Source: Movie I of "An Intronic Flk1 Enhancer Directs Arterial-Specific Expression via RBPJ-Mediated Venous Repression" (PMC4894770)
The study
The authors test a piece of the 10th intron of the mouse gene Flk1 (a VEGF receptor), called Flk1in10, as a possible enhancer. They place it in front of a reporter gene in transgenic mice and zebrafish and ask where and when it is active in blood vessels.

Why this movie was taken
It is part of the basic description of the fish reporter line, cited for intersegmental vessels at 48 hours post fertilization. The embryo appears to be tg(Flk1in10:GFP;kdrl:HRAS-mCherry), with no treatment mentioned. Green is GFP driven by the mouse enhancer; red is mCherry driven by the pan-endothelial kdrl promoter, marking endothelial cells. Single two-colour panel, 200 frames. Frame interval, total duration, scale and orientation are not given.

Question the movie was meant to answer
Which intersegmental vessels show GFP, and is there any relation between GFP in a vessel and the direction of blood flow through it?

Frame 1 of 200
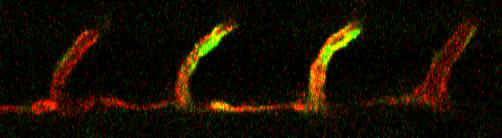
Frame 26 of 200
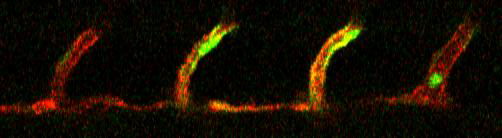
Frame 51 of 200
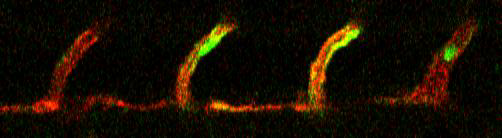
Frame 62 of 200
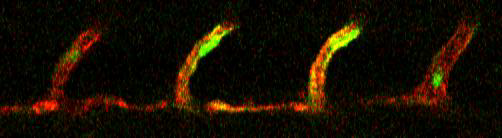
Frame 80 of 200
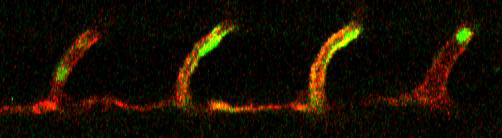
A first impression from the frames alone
Flk1in10 activity divides neighbouring vessels exactly as flow direction does. Frames show: every labelled cell that could be followed moves away from the longitudinal strand in the two GFP-high vessels and toward it in the two GFP-low ones, although all four express kdrl:mCherry. Knowledge: opposite directions mean one pair is arterial and the other venous. Inference: with the published arterial class of the enhancer, the GFP-high pair are arteries. A mouse Flk1 intron element that separates vessels sharing a general endothelial programme is worth following, because the movie cannot say whether identity or flow sets the reporter level. It covers four vessels in one embryo, and orientation is not given.

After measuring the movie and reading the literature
Reporter-bright fish vessels carry blood one way
In one fish embryo, the two trunk vessels that glow with the Flk1 enhancer reporter carry blood one way and the two dim ones carry it the other way, which is the artery-versus-vein split the paper made this movie to show.

What this movie cannot test comes first: it does not show where the vessels join the aorta or cardinal vein, gives no orientation, and cannot separate identity from flow. What it does show is an association in 4 of 4 vessels of one embryo.

The middle two vessels have green/red ratios of 0.76 and 0.65, the outer two 0.19 and 0.20. Near the strand the contrast narrows to about twofold, because the brightest cell bodies sit farther out. Labelled blood cells move in opposite directions in the two pairs: 7 of 7 tracks leave the strand in the bright vessels and 20 of 20 approach it in the dim ones. Because that tracker ignores short tracks, I also scored all unambiguous two-frame steps. These gave 12 contrary steps in V3 and V4. Seven are jumps in V4 consistent with one cell leaving as the next enters; four are small shifts of one slow body in V3, and one is a 3-pixel shift. None amounts to reversed flow.

Naming the bright pair arteries is an inference. The strand lies at the vessels' bend, as does a thin line above the aorta in Figure 2, so flow away from it would be dorsal. I could follow no cell along the strand, but detection there is poor, and its partial GFP counts mildly against this orientation. The paper settles the point better than the movie does: it says GFP is restricted to efferent vessels and cites this movie, and it scores 18 embryos by anatomical connection, with nearly all arteries and about a fifth of veins positive. The split is thus strong, not exact; its worked example includes a vein positive in one cell.

The first reader's proposed tests of cause are largely in the paper too. Without heartbeat, in tnnt2 morphants, GFP dims but stays arterial, although that figure shows examples without counts. Knockdown of rbpj spreads GFP into veins, and DAPM, which blocks Notch, abolishes it. Flow is therefore probably not needed for the pattern, but may support its level. Related work finds that Notch differences precede perfusion in most intersegmental vessels, while another study gives flow a larger part in vein formation.

The observation is confirmed and the interpretation supported, but it is what the movie was published to show. Only the cell counts are added, so interest is low. One slow green body in the third vessel at frames 169-200 remains unidentified and supports no claim.

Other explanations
1. Inverted image: strand is the dorsal anastomotic vessel and the bright vessels are veins. For: no orientation label; GFP in parts of the strand. Against: strand sits at the vessel bend, no cell followed along it (weak null), Fig 2D-F. About 3%.

2. Flow or shear sets the on/off pattern. For: GFP falls without flow. Against: restriction persists in tnnt2 morphants, though shown as example images without counts. About 3% for the pattern; an effect on level is reported by the paper.

3. Focus, bleed-through or display artefact. For: V2/V3 are redder, and the contrast is only about 2-fold near the strand. Against: mean G/R differs 3-4-fold, G and R correlate weakly in V1 and V4 (0.31, 0.29). Under 1%.

4. Chance pairing of 2 against 2: cannot be excluded from this movie alone; made unlikely only by the paper's 18-embryo score.

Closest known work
PMC4894770 (opened; source): same line, movie and conclusion; it scores vessels by connection. Left as new here: only per-cell direction counts for four vessels, which add no biology.

PMC6294260 (opened by passages): flt1enh:tdTomato arterial cells with flow arrows. Same association, different reporter; argues flow activates Notch and that venous cells displace arterial cells in future veins.

PMC6737902 (opened by passages): Notch reporter heterogeneity predicts vessel fate before most vessels are perfused; blocking flow from 29 to 52 hpf does not change tp1 activity. Different reporter, same identity-first logic.

PMC11896612 (not opened, abstract opening only): catalogue of arterial enhancers.

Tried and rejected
Red channel as a second tracer: no motion signal. Cells along the strand: none followed; residual at the V1 base falls into noise (95th percentile 23.6, maximum 32.2), so this is weak negative evidence. Drift, duplicate frames, bleaching: none. Bleed-through: not sufficient. Contrary two-frame pairs: traced one by one in V3 and V4. The slow green body in V3, frames 169-200: one event, identity unknown, not promoted. Artery-versus-vein speed: not compared, n is 2 and 2.

